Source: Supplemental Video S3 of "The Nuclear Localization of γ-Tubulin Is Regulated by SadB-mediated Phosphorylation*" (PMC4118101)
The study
The authors ask what controls where γ-tubulin is found in cultured mammalian cells, and whether serine 385, near its nuclear localization signal, matters for this and for the cell cycle. They express GFP-tagged γ-tubulin, whole or as a C-terminal fragment, with serine 385 intact or mutated.

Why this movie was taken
It follows a living mitotic human U2OS cell expressing the C-terminal fragment (residues 334-452) with the normal serine 385, fused to GFP. Cells were transfected while being synchronized by thymidine. This is a single differential interference contrast (DIC) panel in grey; GFP is not shown here but in a companion confocal movie of the same cell. 63x objective; the methods give one image every 2 min. No clock or scale bar is visible in the frames supplied.

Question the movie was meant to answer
How does a mitotic cell expressing this fragment behave over time?

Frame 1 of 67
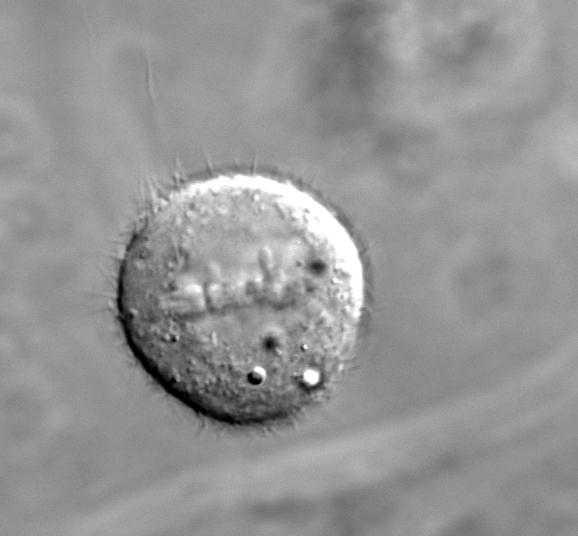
This U2OS cell is in mitosis, at late prometaphase or metaphase: its condensed chromosomes are gathered into a plate across the middle, with a few arms still jutting out toward one pole. The smooth zones flanking the plate, free of the granules that crowd the periphery, are probably the spindle halves, where dense microtubules exclude organelles; DIC resolves neither individual microtubules nor centrosomes here. The cell has rounded up, as cortical actomyosin tension and osmotic pressure normally make it do, and the fine spikes around its edge are probably retraction fibres left by the spread cell. The sharp refractile bodies are probably lipid droplets or vesicles.

Normally, γ-tubulin in ring complexes nucleates microtubules at centrosomes and within the spindle. Once all kinetochores are attached, the spindle checkpoint is satisfied, APC/C triggers cohesin cleavage, and sister chromatids separate before cytokinesis. The expressed fragment (334-452) keeps serine 385 and the nuclear localization signal but lacks the N-terminal GTP-binding region, so it probably cannot nucleate by itself, though it might compete with endogenous γ-tubulin for partners. The test is whether this cell holds its plate, enters anaphase and divides. A near-complete plate shows that the chromosomes can congress, but one frame cannot distinguish normal metaphase from delay.

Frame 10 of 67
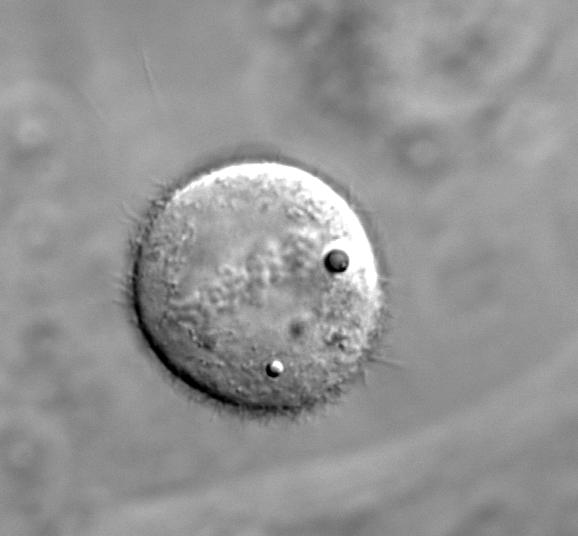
The cell remains in metaphase and swivels its spindle: over about 18 min, if frames are 2 min apart, the chromosome plate tilts by roughly 20-25°. It first swings out and back by about 9° within two frames, then turns steadily over about the next 10 min and has almost stopped by the end, so the spindle rocks before it settles into a new axis. The refractile bodies near the cortex keep almost the same places within the cell, so the spindle has turned inside the cytoplasm rather than the whole cell rolling. In other cells, cortical dynein, anchored by LGN and NuMA, pulls on astral microtubules to produce such turning. Similar forces probably act here, which would mean the asters still reach the cortex, though DIC does not show them.

Sister chromatids have not visibly separated, and no furrow has formed. The plate looks broader and knobbier at the end, which could be loosening or early splitting, but a different focal depth or a tilt of the plate would look the same. A metaphase of this length is not abnormal, so any delay caused by the fragment remains undecided.

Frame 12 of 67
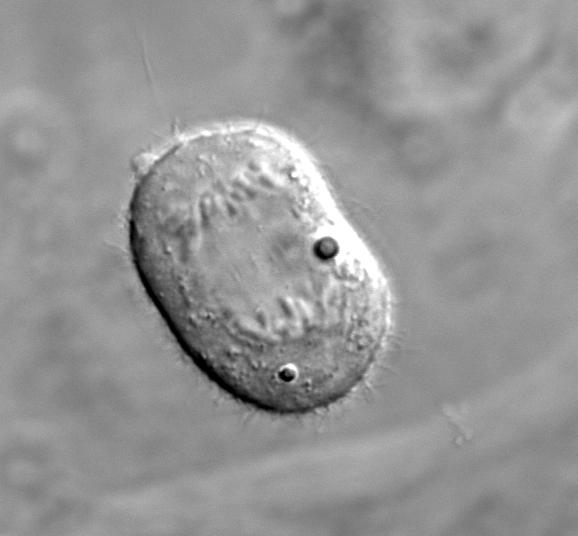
The cell has entered anaphase: the spindle checkpoint must have been satisfied, and the chromatids split into two sets that separate within one frame of the last intact plate. Two minutes later, at the nominal interval, the sets are more than half the former cell diameter apart, their arms trailing inward. This is as expected when separase cuts cohesin and kinetochores lead poleward. The cell itself lengthens only in the second step, mainly toward one pole, so chromosome separation began before the cortex changed shape.

Faint striations between the sets are probably midzone microtubule bundles, which in other cells help drive spindle elongation and direct RhoA to the equator. The equator is flattening and slightly indented on one side, so actomyosin contraction is probably beginning there. The small bleb at the extending pole fits cortical relaxation and rising pressure.

No lagging chromosome or bridge is visible in this focal plane: the fragment has not blocked anaphase entry. The broadened plate noted earlier may have been early splitting.

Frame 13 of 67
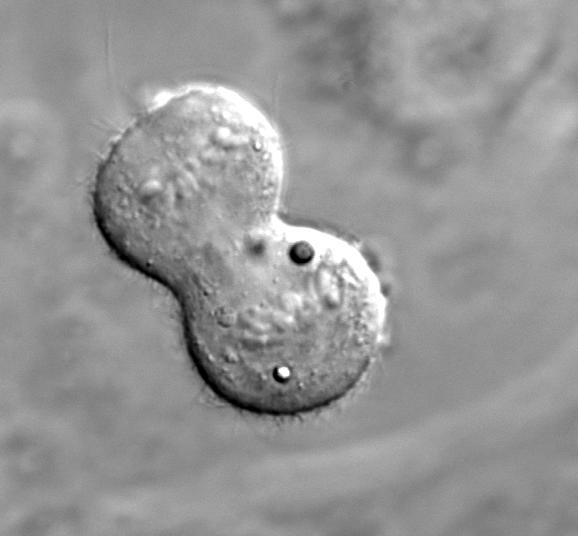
The cell is now dividing its cytoplasm: within one frame, nominally 2 min, its waist narrows by roughly 40%. In other animal cells, midzone and astral microtubules activate RhoA through Ect2, and RhoA drives the actomyosin contraction that probably produces this furrow. It cuts in as a sharp notch on the side that was already indented, with a broader curve opposite, so ingression is asymmetric.

The chromosome sets move about another third farther apart as the cell lengthens, again mainly at the pole that was extending before, while the other set stays almost in place. The sets do not get clearly closer to their polar cortex, so spindle elongation (anaphase B) probably now contributes most. Small blebs on the flank of the other daughter suggest contractile pressure being released at weak cortex.

The furrow lies between the sets, with no obvious chromatin bridge in this plane. Fragment expression has therefore not prevented furrow positioning or contraction; abscission remains to be seen.

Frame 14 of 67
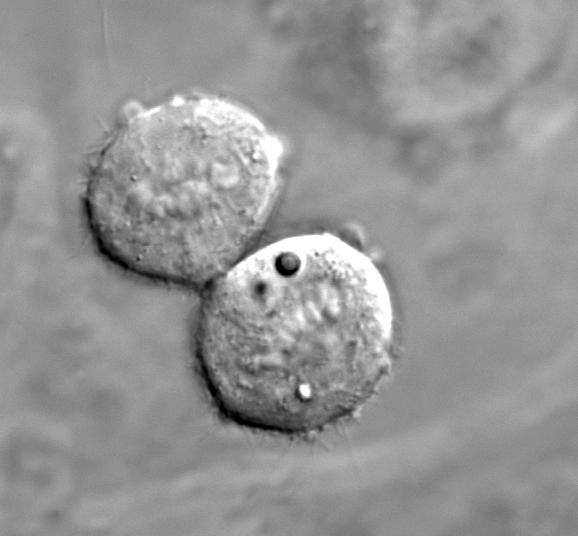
The cell has almost completed furrow ingression. Within one frame (nominally 2 min) its waist shrinks to a narrow neck, roughly a fifth or less of its former width, and the halves round into two similar-sized daughters. The notched side still does most of the travelling, so the neck lies off centre, near the opposite flank. Such eccentric closure probably reflects uneven actomyosin recruitment or adhesion around the ring.

The chromosome sets stay about equally far apart, so spindle elongation has slowed or stopped. As the daughters round up, the still-condensed sets come to lie nearer their centres. In one daughter, chromosomes and refractile bodies swing the same way by about 15-20°, suggesting that its contents turn together as the lopsided furrow closes. Small blebs persist along the outer cortex.

No chromatin is visible in the neck. In other cells, the ring compacts midzone microtubules into a midbody; DIC does not resolve one here. The fragment permits nearly complete ingression, but abscission is not shown.

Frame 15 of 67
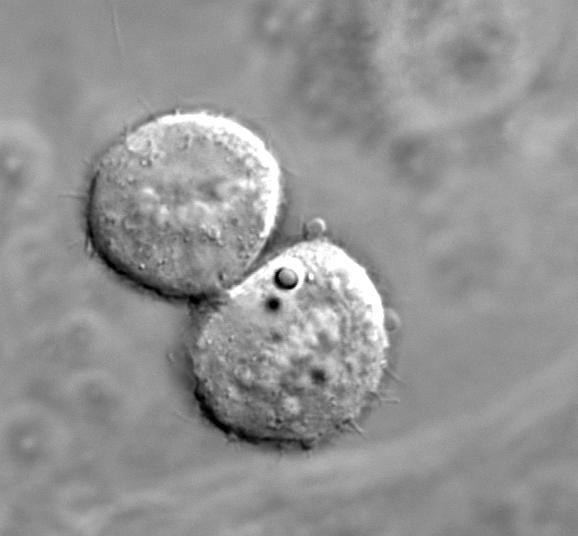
The furrow has paused or slowed near its end: the daughters are still joined by the off-centre neck, which has not visibly narrowed and in this plane even looks slightly broader. After the rapid ingression of the two previous steps, this probably means that the ring has met the packed midzone microtubules, which in other cells resist further closure and become the midbody. Abscission usually follows much later, and DIC resolves no midbody here.

The cortex of the first daughter is calming: its small blebs are gone and its outline is smoothly round, as expected when actomyosin rebuilds beneath the membrane. The other daughter still blebs and looks more angular, its face toward its sister flattened, so cortical tension is probably less even there.

The chromosome sets stay about equally far apart, supporting the end of spindle elongation. They look blurrier, but the focal plane has shifted, as the refractile bodies show, so this is not evidence of decondensation or nuclear envelope reassembly.

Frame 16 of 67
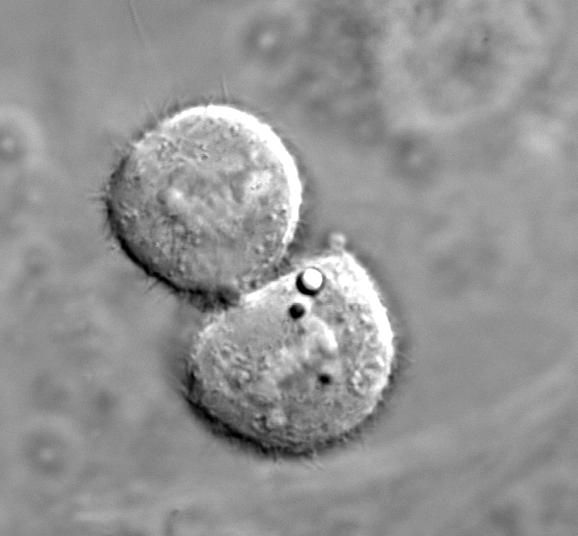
The two daughters have stopped changing much and are settling their cortex while still joined at the off-centre neck, which shows no clear narrowing. This second frame without visible closure supports the earlier reading that ingression has slowed near its end, probably against packed midzone microtubules; no midbody or cut is resolved.

The second daughter is now calming too: the bleb on its outer flank is gone and the one near the cleft is smaller, as expected when actomyosin reassembles under detached membrane and retracts it, although a focal shift could hide part of a bleb. It remains flattened toward its sister, whereas the first daughter is still round.

The pair also pivots by roughly 8°, the first daughter moving most. The second daughter's refractile bodies turn by a similar amount, so this is probably whole-pair movement on a weakly attached base rather than spindle rotation.

The chromatin looks smoother, but the focal plane has changed again, so decondensation cannot be claimed.

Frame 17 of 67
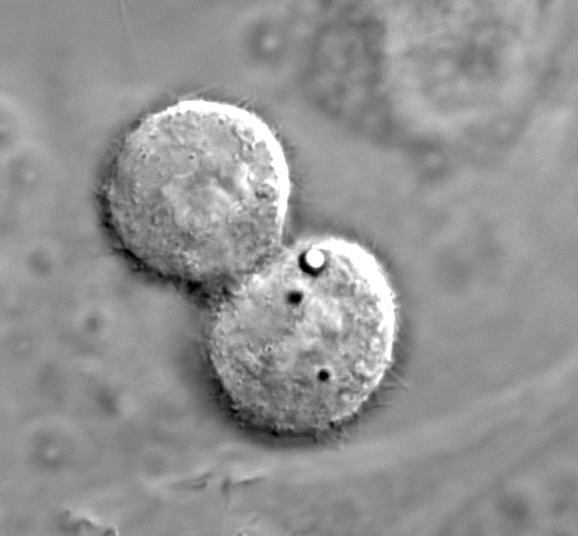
The second daughter has now rounded up to match its sister. Its flattened, angular face has become a smooth curve and the small bleb near the cleft is gone, probably because actomyosin has been rebuilt under the membrane and tension has evened out around the cortex. This continues the calming seen in the first daughter two frames ago.

The line joining the daughters swings back by only a few degrees, and the second daughter's refractile bodies do not turn with it. They spread slightly apart, and the largest ends up closer to the cortex beside the cleft. This step therefore looks more like reshaping than a rigid pivot of the pair.

The daughters stay the same distance apart and remain joined. Their junction looks broader and less sharply divided here, but the companion confocal movie of this cell still shows an open cleft and a neck about as narrow as before, roughly a seventh of a daughter's diameter. The furrow is therefore still holding, and focus explains most of the change. Abscission is not visible, and the chromatin, seen as uneven central patches, gives no clear sign of nuclear reassembly.

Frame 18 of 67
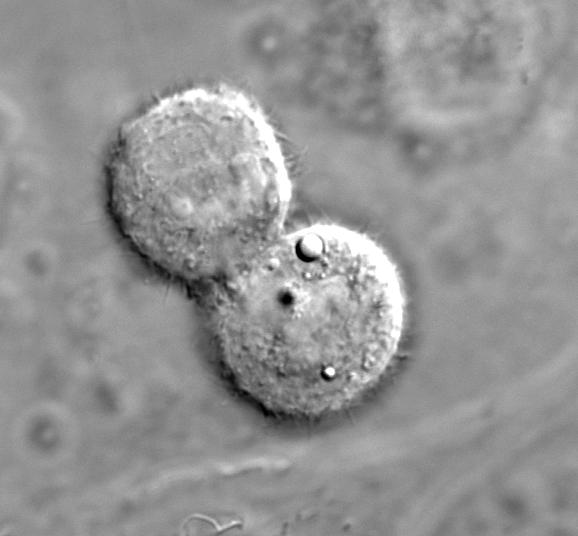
The neck between the daughters is probably starting to widen, although both remain round and joined. In the companion confocal movie of this cell, the bridge of GFP-filled cytoplasm grows in this single step from about a seventh of a daughter's diameter to nearly half, and the daughters' centres draw about 5% closer. A changed focal plane may exaggerate the jump, but it comes when a stable bridge would be expected to stay thin. No new blebs form, and the fringe of fine fibres persists around both, so neither has clearly begun to respread.

In DIC the junction looks broad too, with a sharp cleft on one side and a shallow, shaded slope on the other. The ring may have relaxed, or the daughters may be pressing together around a thin bridge; no dividing membrane or midbody is resolved, so neither regression nor abscission is established.

The coarse chromatin patches have given way to smoother central zones, with a faint curved line in the first daughter. The GFP fragment is still largely kept out of both central zones in the companion movie, so the smoothing is more likely a focal effect than nuclear reassembly.

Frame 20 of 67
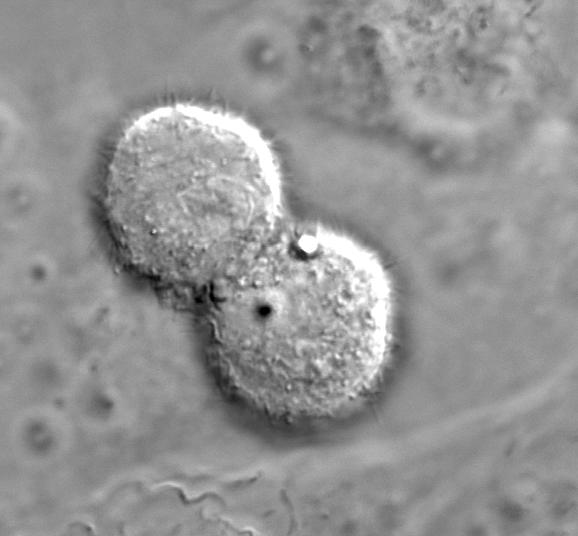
The daughters stay joined by a neck that is no longer narrow, and their chromatin is probably starting to reorganize. In the companion confocal movie of this cell, a bridge of GFP-filled cytoplasm more than a third of a daughter's diameter wide persists beside the remaining cleft, and the daughters' centres draw slightly closer, by less than a tenth. Granular cytoplasm fills the junction in DIC with no visible dividing membrane. This makes partial furrow relaxation more plausible than before, but daughters pressed together and overlapping a thin bridge would look similar, and abscission is not visible.

Over the same two steps the GFP fragment becomes much less excluded from the central chromatin zones of both daughters. This fits loosening chromatin and a nucleus that begins to admit the fragment, which keeps its nuclear localization signal. The focus has also moved toward the substrate, so the timing is approximate. The curved lines in the first daughter change shape and position between frames and could be basal membrane folds.

On the shaded side of the junction, small folded protrusions appear and persist. They could be early ruffles, or surplus membrane gathered by the furrow. Elsewhere both cells remain round, so general respreading has not begun.

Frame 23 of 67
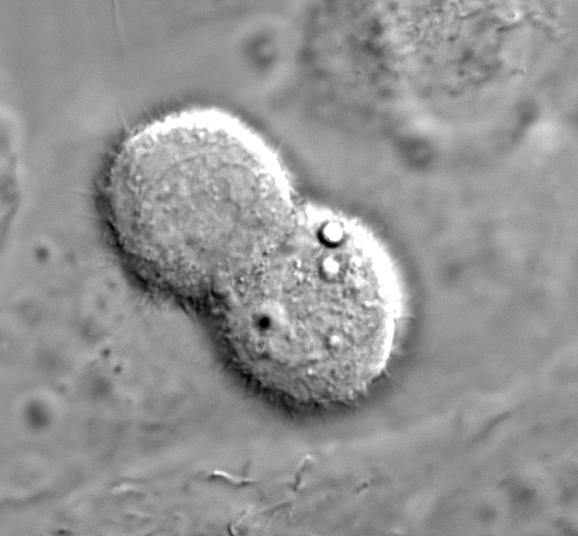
The cell now looks more likely to be losing part of its furrow. Over three nominal 2 min steps, the shaded cleft becomes shallower, the pair shortens slightly, and the junction broadens by about a quarter, mostly in the second and third steps. Two refractile bodies in the second daughter, lying on opposite sides of the region beside the junction, move steadily apart by about 40%, suggesting that the cortex and cytoplasm there are reshaping too. Cortical tension would pull the halves together if the ring lost contractility or its anchorage to the midbody; in other cells, loss of Ect2–RhoA signalling, anillin or septins causes this. Daughters overlapping around a thin bridge could still look similar, and the focus shifts, so failed cytokinesis is not proven.

The folds at the shaded cleft have shrunk, which argues against the early respreading I suggested. A broad, smooth arc in the first daughter recurs with changing focus; it could be a nuclear boundary or a membrane edge. Any link to the fragment remains unknown.

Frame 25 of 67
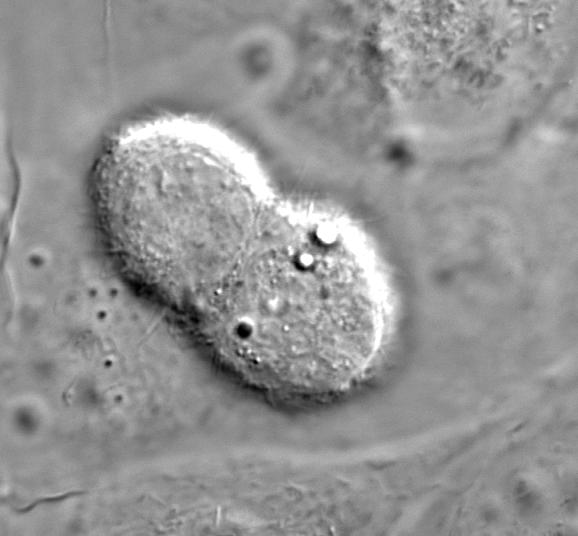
The cell keeps losing the cleft between its two halves: the shaded side almost flattens and the junction widens again. Thin, nearly parallel lines have appeared there, running from the open cleft toward the shaded one, across the division axis. They could be the daughters' apposed or overlapping membranes, and their direction argues against midzone microtubule bundles. The previous frame shows only a curved line, set further into the second daughter, so a changing focal plane or a nuclear edge could also produce them.

The companion confocal movie of this cell does not show the gap that two separate daughters might leave. GFP-filled cytoplasm runs continuously across the junction, and this bridge widens from about 70% to nearly 90% of a daughter's diameter. Furrow regression therefore remains a strong possibility. It is not proven, because in the S385D cell of the same study, pressed-together daughters also merge in the confocal image for a time; falling cortical tension and new adhesion could flatten the facing sides in the same way.

A midbody could lie hidden within the contact, so abscission is not shown. Fine fibres still fringe both halves, and neither has clearly begun to respread.

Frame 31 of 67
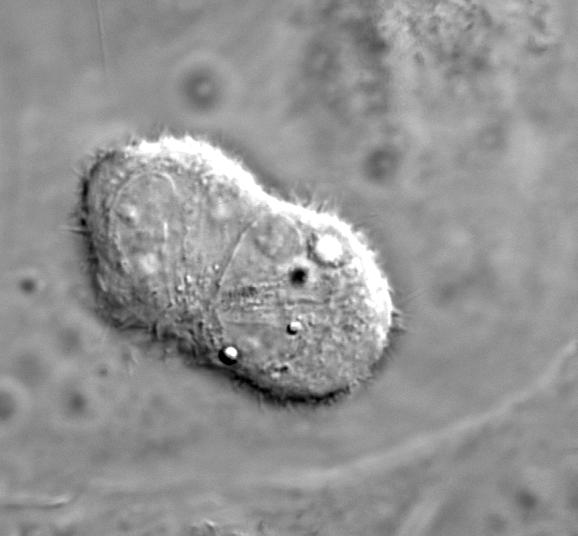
The two halves are settling toward interphase with a fine boundary between them. Over about 12 min, the lines at the junction resolve into a persistent, gently curved border reaching from the open cleft most of the way across. It could be apposed daughter membranes, or in part the envelope of a new nucleus beside it. The contact widens by roughly 15% and the open cleft becomes shallow. Flattening by adhesion would do this, but so would furrow regression: in the companion confocal movie of this cell, GFP-filled cytoplasm crosses the junction without a dark cleft throughout. Neither reading is excluded, and a midbody could persist unseen.

The first daughter now has an oval outline enclosing rounded bodies, probably a reassembled nucleus with nucleoli reforming; the focus shifts again, so the timing is uncertain. A rounded profile in the second daughter, beside the open cleft, could be part of its nucleus or a vacuole.

In the second daughter, granules gather into rows running away from the border, with fine striations by the end. These are probably organelles along microtubule bundles, suggesting that the interphase array is rebuilding despite the fragment. General respreading has not begun.

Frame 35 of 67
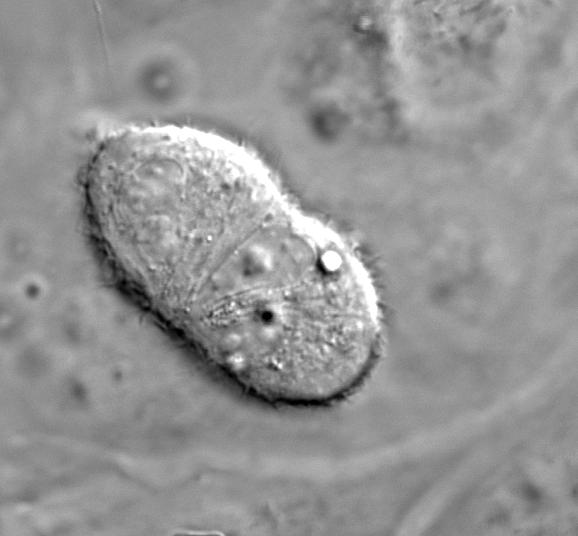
The second daughter has probably rebuilt its nucleus. The rounded profile I left open as a possible vacuole now extends into a smooth, granule-free wedge with a distinct boundary, enclosing a rounded body that is probably a reforming nucleolus. Focus changes may exaggerate this, and the first daughter's nuclear outline fades for that reason. The wedge lies against the boundary between the halves, where two close lines now appear. One continues around the wedge, so part of the curved border I described at frame 31 was probably nuclear envelope rather than apposed plasma membrane.

Granule rows in the second daughter gather into a tapered bundle, and lines in both halves converge on the boundary near the shaded flank. In other cells, microtubules fan out like this from a midbody. A bridge could therefore persist there, or a midbody could remain inside a cell whose furrow has regressed, as in binucleating human hepatocytes [PMC11090133]. Neither is resolved, and abscission remains undecided.

The pair pivots by roughly 10-15°. A small tuft at the first daughter's outer pole could be an early ruffle, but general respreading has not begun.

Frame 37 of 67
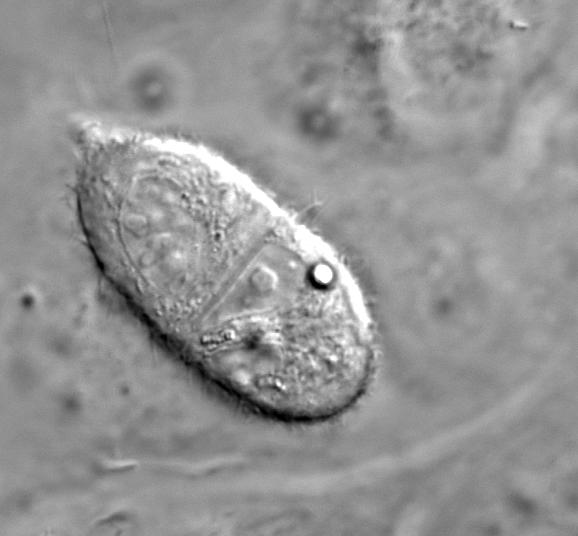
The first daughter is probably beginning to respread at its outer pole. The tuft there enlarges over both steps and the round cortex behind it draws into a tapered corner, which supports my early-ruffle reading. In other cells, integrin adhesion and Rac-driven, Arp2/3-branched actin produce such protrusions after mitosis; the rest of the pair has not yet flattened.

The last open cleft almost disappears, giving the pair one smooth oval outline, while straight, parallel lines still cross between the two nuclei. The line nearer the second daughter is probably its nuclear envelope; the other could be apposed membrane. The contact may be widening by adhesion and reduced cortical tension, but the loss of both clefts would equally follow if the furrow had regressed, and the companion confocal movie shows no gap in the cytoplasm between the halves.

Both halves now show interphase-like nuclei. The first has a large outlined oval with several probable nucleoli, and the second keeps its smooth wedge with one well-defined nucleolus. Improved focus contributes, so nuclear growth cannot be measured. Granules stay clustered where the contact meets the shaded flank, but neither midbody nor abscission is resolved.

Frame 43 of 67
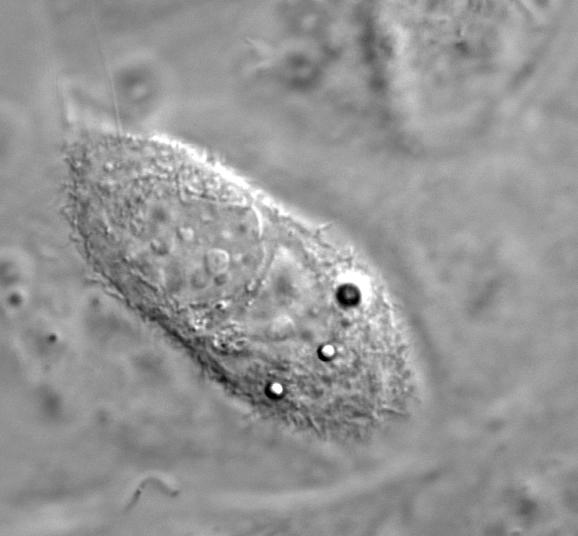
The daughters are now respreading, as mitotic rounding gives way to adhesion. The pair lengthens by roughly 10%, with little change in width, and the steep, heavily shaded flanks soften, as expected of a flattening cell. At the first daughter's outer pole, the tuft fades and a thin sheet projects by the end, so that early ruffle was not steady growth; actin polymerization and new integrin contacts probably drive it. A thin, smooth margin appears beyond the second daughter's outer pole and persists. It could be a lamella, but the companion confocal movie shows no GFP reaching it, so an unlabelled neighbour's edge is also possible.

In the second half of the interval, the first daughter's nucleus, with several probable nucleoli, shifts toward its sister until its envelope abuts the border, which bows toward the second daughter. Much of what now divides the pair is therefore nuclear envelope. Some border persists beside it, less crisp, and does not settle whether there are two cells or one.

The second daughter's granule row shortens into a compact cluster near the shaded end of the border, and a smaller group lies opposite in the first. These could be organelles gathered around centrosomes or bridge microtubules. Focus has shifted and abscission remains unresolved.

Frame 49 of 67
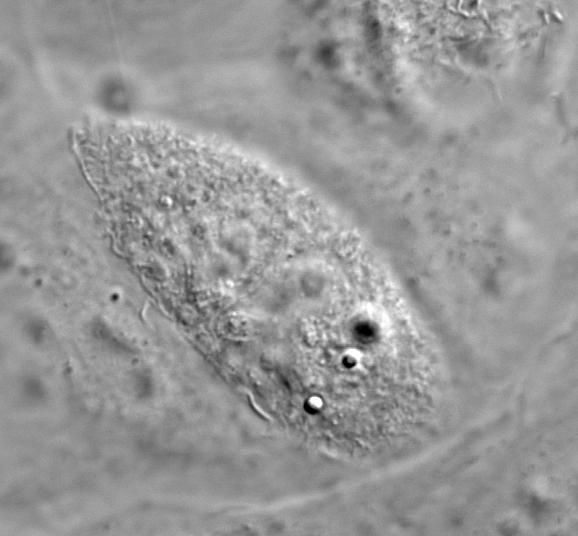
A neighbouring cell now comes to lie against the formerly shaded flank while the daughters keep flattening. Thin, curled margins appear along that flank about a third of the way through the interval and then extend along both daughters, changing shape from frame to frame. They look like the daughters' own ruffles in DIC, but in the companion confocal movie a strongly GFP-positive neighbour shows an edge in the same place and with the same course from the same time. They are therefore mostly that neighbour's active margin, probably a lamellipodium driven by branched actin, brought into view by its advance, by the falling focal plane, or by both. The flank's spiky fringe thins and the shading on both sides softens, so the pair itself is still flattening. The sheet seen earlier beyond the first daughter's outer pole fades within a few frames, so it was not lasting growth.

Close lines between the nuclei remain until the step before the last, then blur into granular cytoplasm as focus changes. In the first daughter, several nucleolar bodies give way to fewer, larger, irregular ones, perhaps by merging, as nucleoli do in early G1, though focus contributes. The second daughter's nucleus keeps a clear nucleolus near the border. Granules still cluster beside the shaded end, but no midbody or abscission is resolved.

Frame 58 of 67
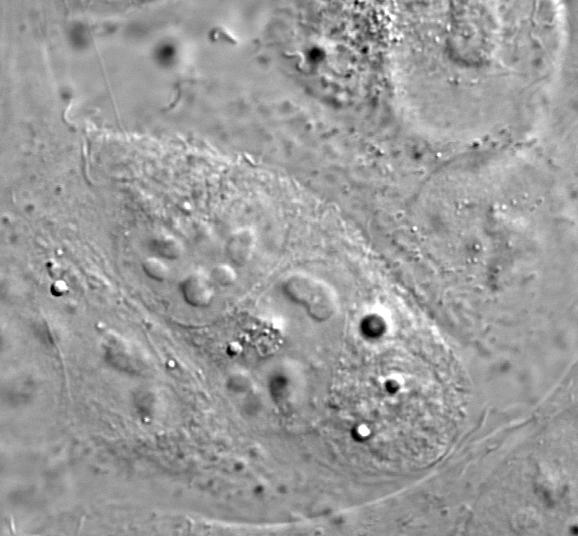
The daughters are flattening into early interphase, and the second daughter's nucleus is probably expanding as it imports protein and decondenses chromatin. Its smooth nucleoplasm now spans from the border to a defined far edge, while two refractile bodies move steadily toward its outer pole as the third barely shifts. In the companion confocal movie both nuclei now stand out above the cytoplasm between them, consistent with nuclear import of the fragment. Flattening also brings both nuclei into clearer focus, so part of the apparent growth may be optical.

In the second daughter, two adjacent nucleolar bodies become one elongated, notched body, consistent with nucleoli fusing in G1; further probable nucleoli lie nearer the flank touched by the neighbour. The first daughter still has about five, so the merging I suggested there was probably a focus effect.

The granule cluster sits in a bay beside the second nucleus, which suits a centrosome-Golgi region, though neither is identified. The neighbour's edge settles into a thin margin along that flank and begins to wrap the second daughter's outer pole. Paired lines reappear between the nuclei, but two facing nuclear envelopes would look like this, so they do not prove a plasma-membrane border; no midbody or abscission is resolved.

